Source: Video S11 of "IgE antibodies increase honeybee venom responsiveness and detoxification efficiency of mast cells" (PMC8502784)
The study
The authors activate cultured mouse and human mast cells, with or without IgE, and test how they respond to honeybee venom and whether the substances they release, including heparin and proteases, alter the venom's effects.

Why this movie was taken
It belongs to a set of venom toxicity tests on mouse 3T3 fibroblasts. Venom is added untreated, or after mixing with supernatant of activated mast cells; the supernatant is used as is, or first treated with protamine (a heparin antagonist) or protease inhibitor. If this is S11, the supernatant is from human mast cells activated with IgE/anti-IgE and was treated with protease inhibitor. Fluo-4 (green) is a calcium dye loaded into the fibroblasts; To-Pro-3 (turquoise) stains nuclei of dead cells. Single-panel confocal time lapse, started immediately after venom addition; printed clock 0 to 60 min, 227 frames (about 16 s apart if evenly spaced). Scale bar 50 µm.

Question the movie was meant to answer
How do fibroblasts exposed to this venom mixture look over an hour, and do any of them die, and when?

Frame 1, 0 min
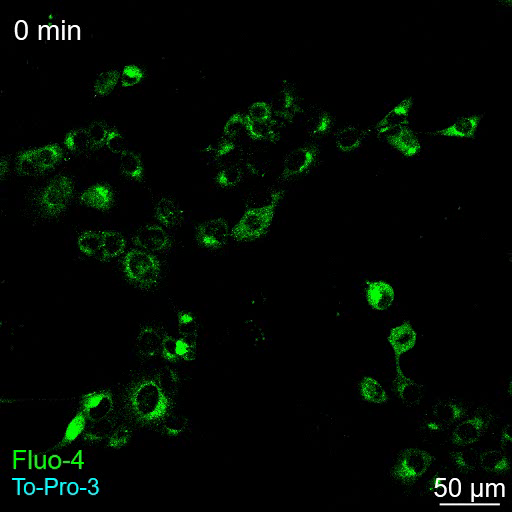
These are 3T3 fibroblasts, adherent cells whose plasma membrane keeps cytosolic calcium roughly ten-thousand-fold below that outside, while pumps in the plasma membrane and endoplasmic reticulum remove what leaks in. The venom attacks that barrier: in other work, its cationic peptide melittin inserts into lipid bilayers and opens pores, and phospholipase A2 digests the phospholipids. A breached cell should flood with calcium, raising Fluo-4, then lose the dye and admit To-Pro-3, which cannot cross an intact membrane, to its nuclear DNA. Mast-cell supernatant could blunt this through polyanionic heparin binding melittin or through proteases cutting venom components. Which supernatant was used is unsure: the files appear to be numbered two ahead of the videos, so this is probably Video S9, with both routes open, rather than S11, where protease inhibitor closes the second.

At the start the membranes are still holding: no nucleus shows To-Pro-3, and the cells retain Fluo-4. Most have dim cytoplasm around a darker nucleus, often with a brighter patch beside it, probably dye trapped in organelles, which suggests resting calcium. One compact cell, tied to a neighbour by a thin process, instead has a dye-free bar across its middle, as a metaphase plate would leave, so it is probably in mitosis. A few cells are much brighter, including a spindle-shaped one; they may have higher calcium, more dye or greater thickness, and one frame cannot tell whether venom has already acted on them.

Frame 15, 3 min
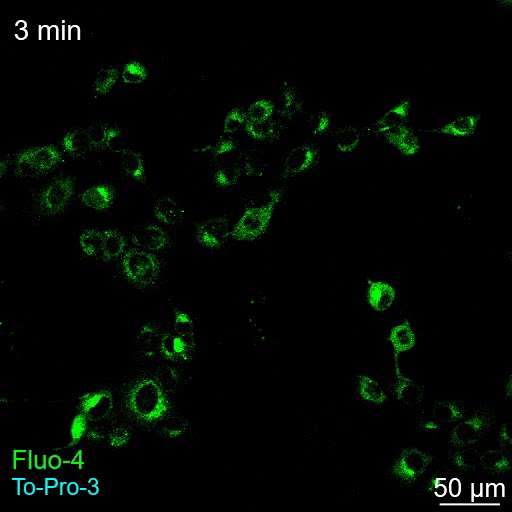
One fibroblast seems to be entering anaphase while all the cells keep their membranes sealed. In the compact cell with the bar-like dark centre, the bar broadens from about 2 min and by 3 min becomes a larger, uneven clear area as the cell grows slightly longer. Separating chromosome masses would do this, although without a chromosome label rotation of the plate is possible.

No cell shows a Fluo-4 surge, and no nucleus takes up To-Pro-3. Three quiet minutes say little about protection: in a companion movie, probably venom alone, cells that later die are just as quiet at this stage. Slow accumulation of membrane damage, neutralised venom and a low dose all remain possible.

The few very bright cells stay bright, including the spindle-shaped one, which makes a brief calcium transient unlikely and favours heavier dye loading or greater thickness, although sustained high calcium is not excluded. Fluo-4 across the cells falls by about one-seventh, opposite to the rise expected from calcium entry; bleaching or dye loss could account for it. Cells keep their processes and contacts while some subtly change outline, such as the spindle cell becoming more compact as its tail shortens, which suggests ordinary cytoskeletal remodelling rather than collapse.

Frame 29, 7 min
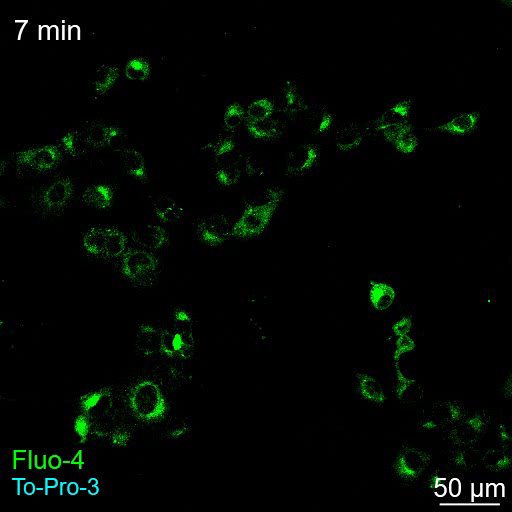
One fibroblast now appears to divide in the presence of the venom mixture. The compact cell joined by a thin process to its lower neighbour lengthens from about 4 min, narrows at its middle by 6 min and is two lobes by 7 min, each with its own dark, dye-poor centre. After the earlier bar-like dark zone, elongation followed by an equatorial pinch fits anaphase and cytokinesis, in which an actomyosin ring draws the membrane inward. Chromosomes are not labelled, but a venom-induced contraction or bleb would not readily split the dark centre between two similar lobes. This cell therefore probably still has the ATP, cytoskeletal control and intact membrane that furrowing requires.

The bright spindle-shaped cell pulls in its tail and becomes more compact, probably through loss of adhesion at that end. It has lost about a third of its Fluo-4 since the start, against about a quarter across all cells, so dye leakage or early venom stress cannot be excluded. Elsewhere the fibroblasts largely keep their shapes, Fluo-4 declines slowly, and no nucleus takes up To-Pro-3, so no lytic permeabilisation is evident by 7 min.

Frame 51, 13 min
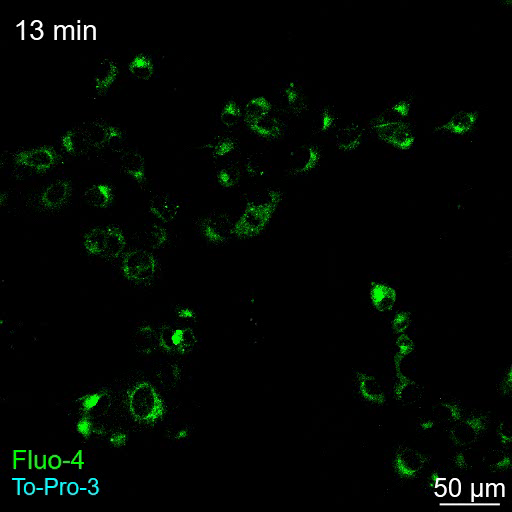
The probable division has progressed. The two lobes seen at 7 min have drawn apart into separate, rounded bodies of similar size, with a dark gap between them by 13 min, while the lower one keeps its process to the neighbouring cell. A venom-induced bleb would more likely retract or swell, so this strengthens the case for cytokinesis. The daughters may still share a thin midbody bridge too faint to resolve, and neither has begun to spread.

The bright spindle-shaped cell has drawn in almost all of its tail and is now a small round body holding about half its starting Fluo-4. Detachment at the tail would round it, while dye leakage or lifting out of the optical section would dim it; its nucleus is unstained.

The other fibroblasts mostly hold their outlines and contacts, with only small shifts consistent with ordinary motility. Their Fluo-4 is down by about a third from the start, without a calcium surge, and no nucleus takes up To-Pro-3. This does not yet show that venom was neutralised: in the probable venom-only companion movie, cells that die later are also almost all unstained at 13 min. Slow phospholipid damage could be accumulating unseen, since neither dye reports it until the membrane leaks.

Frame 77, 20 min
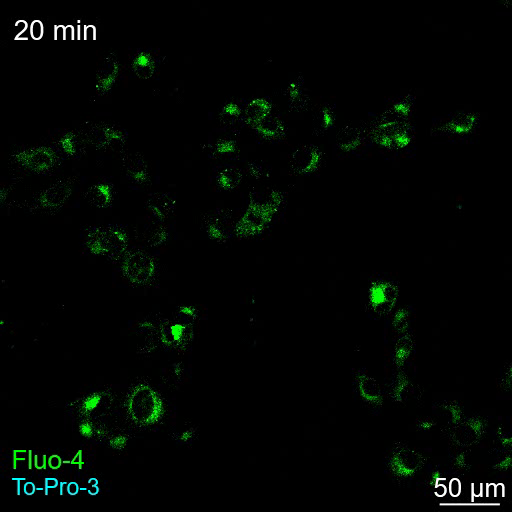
The probable daughter cells now seem to be leaving mitosis. The lower one has lengthened from a small round body into an oval with a dim, nucleus-like centre, and the upper one is slightly less round, as expected when cortical tension falls and the cells rebuild adhesions. In each, Fluo-4 gathers on the side facing away from its sister. The process linking the lower daughter to its neighbour is now only a faint trace in this plane, because it has thinned or begun to retract. Progress beyond furrowing supports division over a venom-induced bleb.

In the bright compact cell beside them, Fluo-4 becomes concentrated in one patch next to the nucleus while the surrounding cytoplasm dims, with little change in its total. Calcium entering through pores should brighten the whole cytoplasm, so dye collecting in organelles, or flattening that changes the optical section, is more likely. The former spindle-shaped cell stays round and keeps losing signal, to a little over a third of its start.

Elsewhere the fibroblasts keep their positions, and Fluo-4 slowly weakens and looks grainier, probably through bleaching, dye extrusion or compartmentalisation. Gradual leakage is possible, but no nucleus takes up To-Pro-3, so no death is detectable by 20 min.

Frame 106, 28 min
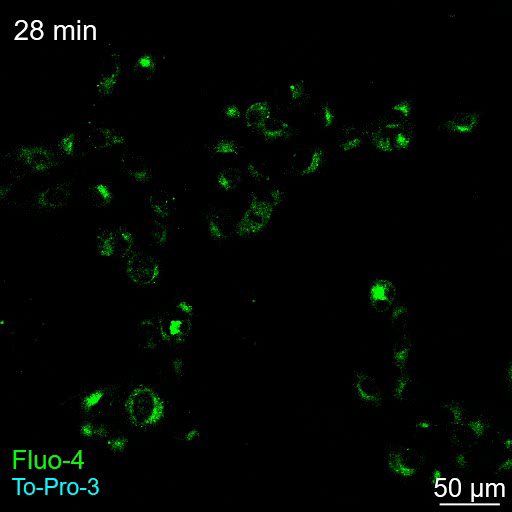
The fibroblasts continue to keep their membranes closed to To-Pro-3 through 28 min, with no Fluo-4 surge, but one cell is fading far faster than the rest. The former spindle-shaped cell, rounded since about 13 min, loses some two-fifths of its remaining Fluo-4 in this interval while the cells as a whole lose about a tenth; it now holds less than a quarter of its starting signal. Dye leaking through a damaged membrane would do this, and so would a poorly attached cell rising out of the optical section. Its nucleus is unstained, but if the cell has left the plane a stained nucleus there would be missed too.

Elsewhere the remaining Fluo-4 sits mostly in patches beside the nucleus. If these are organelle-trapped dye, they could persist even in a cell whose cytosolic dye had leaked out, so the unstained nuclei are the stronger evidence against lysis.

The probable daughter cells remain separate, and the upper one becomes fainter and less compact. Flattening as it re-adheres would thin the cell in this optical section, though dye loss or focal drift could do the same. Among the left-hand cells, a touching pair that began as two rings around two dark nuclei has changed: one partner has lost its dark centre and become a granular patch, while the other keeps a partial ring. That partner probably rounded or shifted through the plane; nothing here is a division.

This slow, local movement without swelling or widespread rounding suggests working adhesion and cytoskeleton in most cells.

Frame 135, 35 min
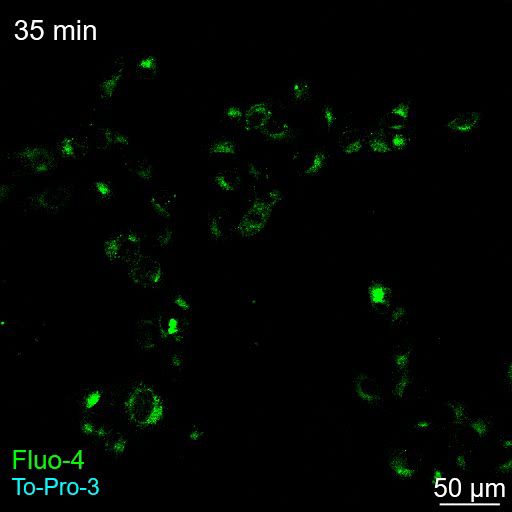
The fibroblasts stay in the same state through 35 min: no nucleus takes up To-Pro-3 and no cell shows a Fluo-4 surge, so neither lysis nor large, sustained calcium entry is evident. This is the first stretch where silence is informative: in the probable venom-only companion movie, Fluo-4 rises abruptly in many cells at about 27–29 min and over twenty nuclei are stained by 35 min. Brief calcium spikes could still fall between the sampled moments.

The change here is slow and local. In the bright, isolated rounded cell, the weak signal around the edge fades while the patch beside the nucleus stays intense and becomes rounder. Loss of cytosolic dye, by extrusion or bleaching, with retention in organelles would produce this, as would a small change in the cell's height through the focal plane. Slow leakage cannot be ruled out, but the nucleus remains unstained. The former spindle-shaped cell dims further, to about a sixth of its start, still without To-Pro-3.

In the left-hand pair, the granular patch and the bright cap of its neighbour now frame one dark, nucleus-like area, so only one of the two nuclei seen at the start is still in this plane. Other cells shift slightly but keep their arrangement, without spreading collapse, consistent with venom activity staying below the lytic threshold.

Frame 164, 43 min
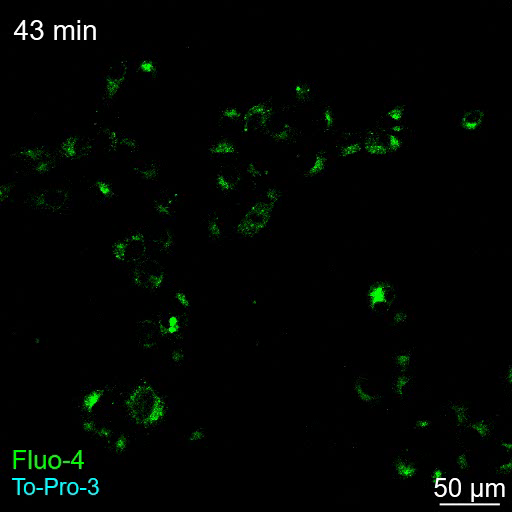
One fibroblast abruptly loses its grip while its membrane stays closed to To-Pro-3, and the group beside it recoils the other way. The isolated cell at the far right of the upper group, once joined to it by a thin process, keeps its elongated shape until about 42 min. Its inner end then snaps back roughly 8–10 µm in about a minute, leaving a compact ring around a dark nucleus, while the facing edge of the group starts to move in the opposite direction. Such mutual recoil suggests that a tension-bearing link or shared adhesion between them let go, under actomyosin pull, although no link is resolved just before the release. The cell's total Fluo-4 does not change as its area shrinks, so the denser look comes from compaction and a calcium rise is unlikely. Weakening of the adhesion by venom remains possible.

In the bright rounded cell, the intense patch becomes irregular beside the dark, rounded area that is probably its nucleus. In the left-hand pair, the remaining ring now closes more completely around its one visible nucleus-like area, with the granular patch still at its side. The former spindle-shaped cell is down to about an eighth of its starting Fluo-4.

Elsewhere arrangements persist, without a widespread Fluo-4 surge or any To-Pro-3-stained nucleus, so no death is detectable by 43 min.

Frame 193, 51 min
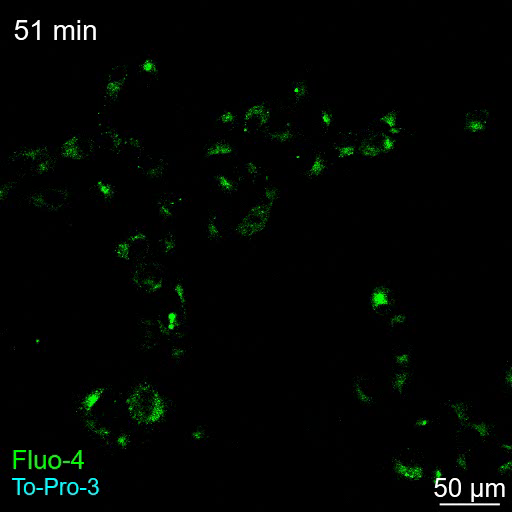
The fibroblasts still keep To-Pro-3 out at 51 min, and the cell that pulled in at 43 min shows no sign of dying. Its ring gives way to Fluo-4 gathered in a patch on one side of the dark, nucleus-like area, a change mostly complete by about 48 min. It stays as compact as before and drifts a few micrometres further from the group, whose facing edge also continues to withdraw, as cells do when tension between them has been released. It neither swells nor brightens, which argues against a lasting calcium rise and favours a retraction it survived, but it has not re-spread.

Two other cells also change shape. One beside the bright paired patches stretches into a thin strip. One near the lower right edge of the culture widens into a granular crescent, and its total Fluo-4 rises by about two-fifths as its area grows in proportion, with no brighter peak. Flattening into the plane, or a neighbour entering it, fits this better than a calcium surge, though a modest rise cannot be excluded. In the bright rounded cell the intense patch becomes smaller and rounder, as organelle-held dye might.

Elsewhere Fluo-4 stays steady or fades slightly. Venom activity therefore remains below what visible lysis requires, though sublethal membrane damage would go unreported.

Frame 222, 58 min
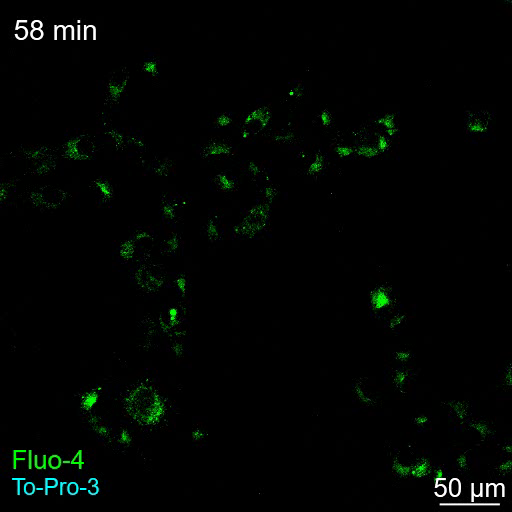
The fibroblasts near the end of the hour still hold their membrane barrier: no nucleus takes up To-Pro-3 and no cell shows a Fluo-4 surge by 58 min. The cell that pulled in at 43 min stays compact and slightly fainter. It has not re-spread, but 15 minutes without staining argues that its retraction was not the start of lysis.

The crescent near the lower right edge comes apart into two bodies: a dim gap opens from about 54 min, and by 56–58 min a rounder, granular body lies beside a smaller remnant. Their combined Fluo-4 hardly changes after about 54 min. Two overlapping cells moving apart, or one cell rounding away from a trailing part, would look like this; the visible steps of mitosis are missing, so a division is unlikely. Venom-induced fragmentation cannot be excluded, but neither body stains.

Other shape changes are small and partly reverse. The cell that had stretched into a strip beside the bright paired patches shortens again, consistent with a protrusion extending and withdrawing. In the bright rounded cell, the intense patch broadens and turns irregular, so its earlier rounding was no steady trend; shifting organelles or focus probably explain both. The former spindle-shaped cell is now barely detectable.

Venom activity thus stayed below visible lysis for nearly all cells. Heparin binding melittin fits this, but if proteases were left active in this supernatant, the movie cannot separate the two.

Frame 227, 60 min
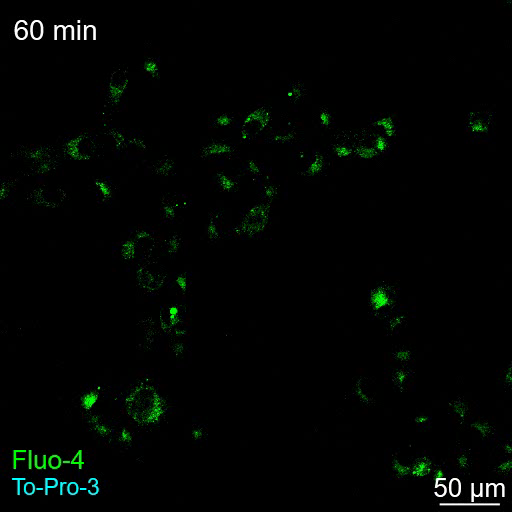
The fibroblasts finish the hour with their membrane barrier still holding: no nucleus takes up To-Pro-3 and no cell shows a Fluo-4 surge between 58 and 60 min. Cells keep their outlines and neighbours, the cell that pulled in at 43 min stays compact, and the remaining small changes are no larger than the flicker between moments.

For the movie's question, no fibroblast visibly dies within 60 min. One fate is unsettled: the formerly bright spindle-shaped cell, which rounded by 13 min, now has under a tenth of its starting Fluo-4, against about a third across all cells. It may have lost its dye through a damaged membrane or left the plane; it never stained. The probable division and the later local shape changes suggest that many other cells kept working cytoskeleton and energy supply. Melittin-type pore formation, if present at all, probably stayed within what their membrane repair and calcium pumps can handle.

No nucleus stains here, so the movie itself does not prove To-Pro-3 would report a dead cell. The companion movies supply that check: in the probable venom-only experiment, Fluo-4 surges and most nuclei stain between about 27 and 60 min. Fading Fluo-4 still makes late, small calcium rises harder to detect.

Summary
Fibroblasts survive venom only while their plasma membrane stays sealed or can be repaired. In other work, melittin opens pores and phospholipase A2 digests lipids, so a badly breached cell should flood with calcium, raising Fluo-4, and then admit To-Pro-3 to its nuclear DNA. No nucleus stains and no such surge appears here from 0 to 60 min. Instead, Fluo-4 falls by about half by 28 min and two-thirds by 60 min and remains mainly in patches beside the nucleus, probably through bleaching, dye extrusion and trapping in organelles.

The cells also stay mechanically active. One probably divides: a metaphase-like dark bar at 0 min, elongation from 4 min, a pinch at 6–7 min and two separate bodies by 13 min. At 42–43 min an isolated cell and the group it had been tied to recoil from each other. One exception is the bright spindle-shaped cell, which rounds up by 13 min and then loses over nine-tenths of its Fluo-4.

In a companion movie, probably venom alone, the same surge and staining begin at about 27 min and reach most cells. Venom activity here therefore stayed below the lysis seen there, as neutralisation by mast-cell products would predict.

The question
No fibroblast visibly dies within the hour. The cells mostly keep their neighbours, become fainter and in places more compact, and no nucleus takes up To-Pro-3; the retracted cell is still unstained at 51 and 60 min. The answer is clear for To-Pro-3-detectable death, since the stain works in the companions. It is only partial for harm: the spindle-shaped cell may have leaked its dye or left the plane, and sublethal damage, brief calcium spikes and later death could be missed. The first 25 min alone would not show protection, because cells in the probable venom-only movie are then also intact. The cause is not shown here. File order suggests this is Video S9, with supernatant that was not treated with inhibitor, so heparin and proteases are both possible. In the probable protamine movie nuclei already stain at 0 min, which fits a role for heparin, but death there is faster than with venom alone, so protamine or cell condition may contribute.

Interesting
1. A fibroblast probably completes division in venom (0, 3, 7 and 13 min), which would mean its spindle, furrow and energy supply still work. Confidence is fairly high: a dark bar becomes two dark centres before the cell pinches, although no chromosomes are labelled. Histone-labelled cells, with division counted with and without venom, would test it.

2. The bright spindle-shaped cell rounds and fades (0, 13, 28 and 60 min), to under a tenth of its Fluo-4 against a third for all cells. Dye leakage without To-Pro-3 entry, detachment out of the plane, or extrusion could each do it; confidence in any is low. Focal stacks and a calcium-insensitive cytosolic dye would separate them.

3. One cell and its neighbouring group recoil in opposite directions from 42–43 min, the cell's inner edge moving 8–10 µm in about a minute without gaining Fluo-4. A released tension-bearing link is likely; whether venom weakened it is unknown. Labelled focal adhesions and cell contacts, a myosin inhibitor and recoil rates across venom doses would distinguish these.

